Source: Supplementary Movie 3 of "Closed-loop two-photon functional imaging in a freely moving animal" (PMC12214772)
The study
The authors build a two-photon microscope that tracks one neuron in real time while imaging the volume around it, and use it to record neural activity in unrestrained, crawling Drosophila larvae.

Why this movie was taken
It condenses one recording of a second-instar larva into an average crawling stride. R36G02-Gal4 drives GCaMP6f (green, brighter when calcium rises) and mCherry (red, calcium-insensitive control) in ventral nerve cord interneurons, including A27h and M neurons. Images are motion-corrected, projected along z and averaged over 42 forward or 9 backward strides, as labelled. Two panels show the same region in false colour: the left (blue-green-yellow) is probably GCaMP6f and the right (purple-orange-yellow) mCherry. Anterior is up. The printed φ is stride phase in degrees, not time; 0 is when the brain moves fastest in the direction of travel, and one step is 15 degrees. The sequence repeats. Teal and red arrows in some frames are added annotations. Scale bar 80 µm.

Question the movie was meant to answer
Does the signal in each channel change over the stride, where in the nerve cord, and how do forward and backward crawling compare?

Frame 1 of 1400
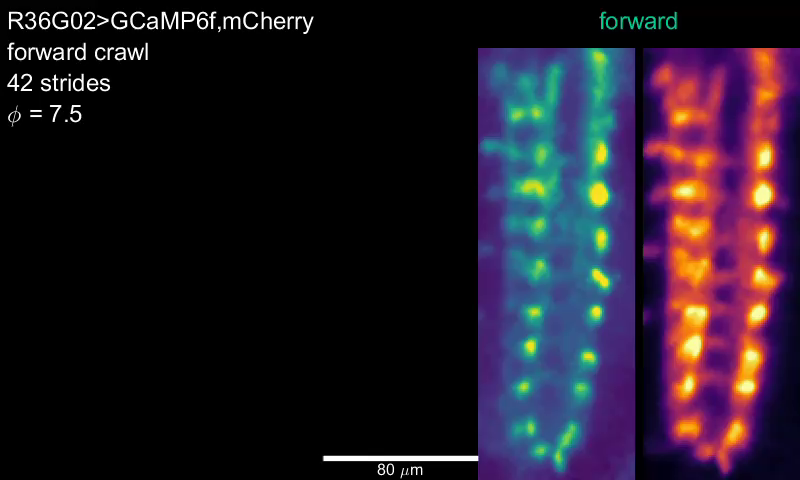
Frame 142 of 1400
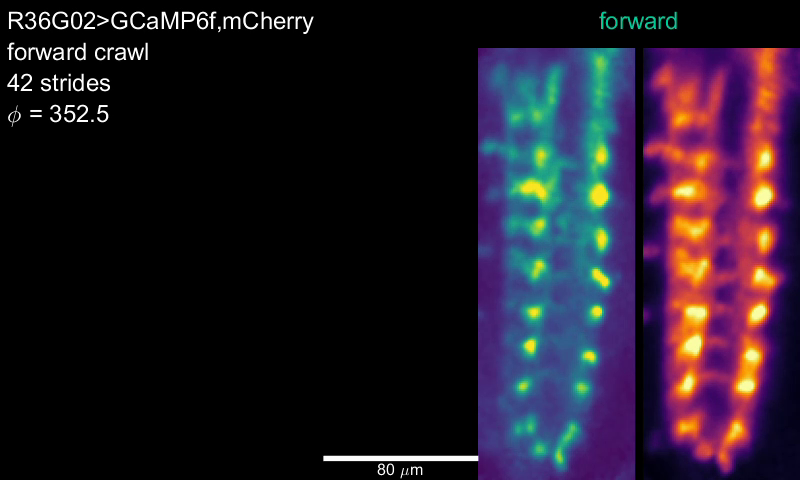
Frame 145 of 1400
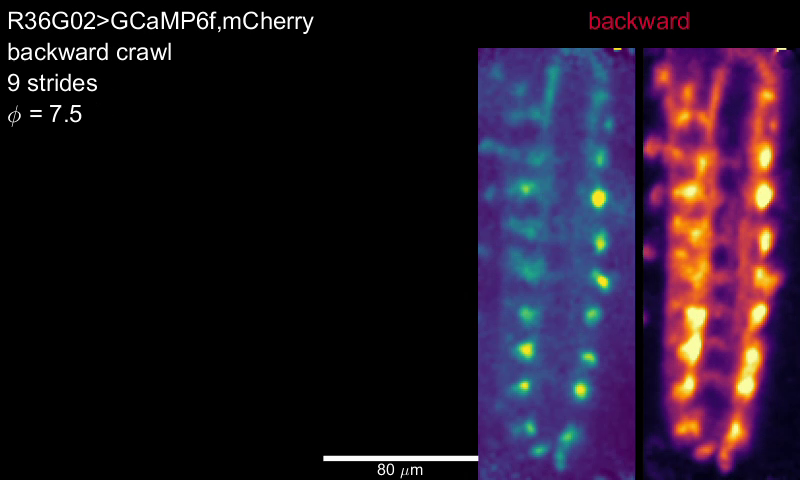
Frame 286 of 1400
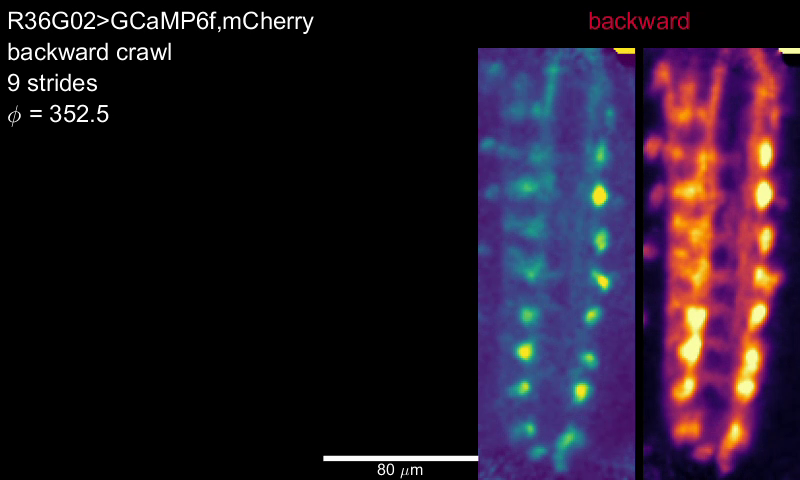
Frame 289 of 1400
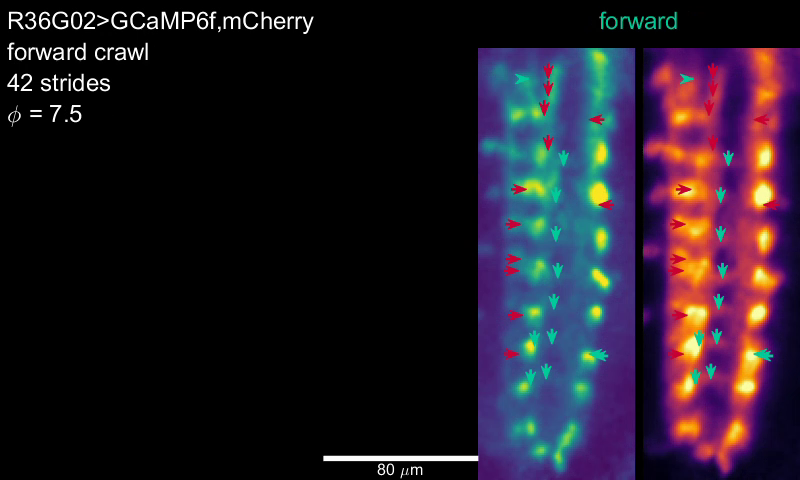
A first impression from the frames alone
An anterior longitudinal neurite flares once per stride in both directions, tied more to stride phase than to the segmental wave. Seen: in forward strides GCaMP6f along this process rises by about 202.5°, peaks near 232.5° and fades, while the segmental wave is mid-cord and the neighbouring anterior-middle cluster peaks only near 352.5°. In backward strides it flares at about 127.5-217.5°, together with that cluster. Both flares fall in the half-stride opposite peak brain speed, although the waves reach the front of the cord at very different phases. The forward dissociation argues against this being simply the axon of the neighbouring cluster. Inference: it may carry a stride-timing signal such as descending drive, a motor copy to the brain, or sensory feedback from head movement. mCherry rises somewhat in forward strides (about a quarter, from the notes), so motion contributes, but it does not reproduce the GCaMP6f flare.

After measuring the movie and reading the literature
Anterior tract probably follows one segment's wave
In one crawling fly larva, a nerve-cord tract running toward the head brightens with calcium in step with strides, forward and backward, and across strides its timing fits the wave passing one segment further back better than it shows a separate stride clock, although timing against brain movement itself was not tested.

Not tested: tract timing against brain speed in single strides, cell identity, and a second GCaMP larva.

A thin longitudinal process at the front of the nerve cord flares with the stride. I converted the false colour back to intensity. In the average of 42 forward strides it peaks at about 232 degrees; in the average of 9 backward strides it sits on a plateau from about 127 to 217 degrees. The nearby anterior cluster peaks at 333 degrees forward, so the first reader's dissociation is real. mCherry contrast rises in the same phases, about 1.5-fold in both directions, so movement contributes. The background-subtracted green/red ratio still rises 1.6-fold forward and 2.9-fold backward. Movie 1, the same recording, shows the coupling stride by stride (forward r=0.54, chance range -0.16 to 0.17). Tract peaks lie near 39 of 42 forward and 10 of 11 backward wave events, but that window is permissive and has no chance rate. A roughly matching region in one GFP larva fluctuates little.

The evidence does not support stride phase over the segmental wave. After red correction the two peaks are 90 degrees apart. Mid-cord segments themselves peak at similar phases both ways, about 223 and 231 degrees at one rung, so a mid-cord axon would look phase-locked. In single strides, one of five clusters has equal leads: 0.42 s (0.31-0.54) forward and 0.34 s (0.13-0.45, six chunks) backward. A common lead of 0.35 s gives correlations of 0.63 and 0.84.

Some measurements go the other way. Uncorrected tract traces in the two directions correlate 0.73 at the same stride phase. In stride averages the lag to that cluster is 75 degrees forward but 0 backward, the best zero-lag partner differs by direction, and a shared bundle without lag fits poorly. A phase component, or different axons in each direction, is therefore not excluded.

The plain reading, inferred, is an ascending axon of a wave neuron. The paper calls the backward-active structure an apparent ascending process resembling M, and the review file cites a preprint, which I could not open, with A19f (equated with M) active in both directions in fictive crawling. The forward flare is plotted in Fig. 3a and 3c but not discussed in passages read. Left as new is modest: forward activity of a putative M axon in one crawling larva, where putative M cell bodies are described as inactive. Sampling was 0.47 s, and images are z-projections. Figures S1 and S6 were not viewed as images.

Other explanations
(1) A stride-phase signal (descending drive, efference copy, head feedback): about 18%. For: both flares fall in the slow half of the stride; uncorrected traces correlate r 0.73 at zero phase shift. Against: red-corrected peaks are 90 deg apart (232.5 and 142.5 deg); mid-cord rungs and clusters also peak at similar phases both ways (medial y236 223 and 231 deg, though weak backward; cluster y222 250 and 227 deg), so a mid-cord axon would look phase-locked. The direct test against single-stride brain speed was not run.

(2) Different axons in one tract, A27h or other mid-cord neurons forward and M neurons backward: about 17%. For: stride averages match y262/m268 forward (r 0.97/0.95) and y185 backward (0.90). Against: one common lead from L272 suffices in single strides. The z-projection cannot separate them.

(3) Motion, depth or correction artefact: about 5%. For: mCherry contrast rises in the same phases, 47 to 71 forward and 60 to 93 backward; red tract correlates 0.34 (F) and 0.27 (B) with L228. Against: corrected ratio rises x1.64 and x2.9, red-regressed correlations persist, GFP fluctuation is small.

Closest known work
Nearest opened: PMC12214772 (source), which reports an M-like ascending process in backward crawling. Left as new: its forward flare and its lag to one segment, in one larva.

Jonaitis et al. 2024 preprint (not opened, not found by search; described in the peer-review file): A19f, equated with M, is active in forward and backward fictive crawling. Same: bidirectional activity. Different: another driver, not crawling animals; whether it gives tract timing is unknown to me, and it could remove the novelty.

PMC4829418 (Fushiki 2016, passages read): R36G02 imaging in isolated cords; A27h forward only; marks an axon of a different cell; no account of this tract in passages read.

PMC10303936 (Yamaguchi 2023, passages read): A27h neurons in crawling larvae, posterior-anterior timing, GFP ratio fluctuations about 20%; no tract in passages read.

Search hits only: PMC4637366, PMC6572865, bidirectional waves and intersegmental feedback neurons.

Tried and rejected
Bundle model on stride averages with shared weights and no lag: poor. Single-direction fits reached R2 0.95-0.96 but did not transfer between directions. Bundle with a common lead: no real gain over one segment. Pure red-channel explanation: rejected by ratio and partial correlation. Nearby-peak event counts: kept only as description because no chance rate was run. The spectral 3.34 s forward period was not used because stride durations vary; median wave intervals were 2.6-2.8 s forward, 6.1-6.6 s backward. Not run: brain-speed alignment of single strides, a null for the backward correlation.

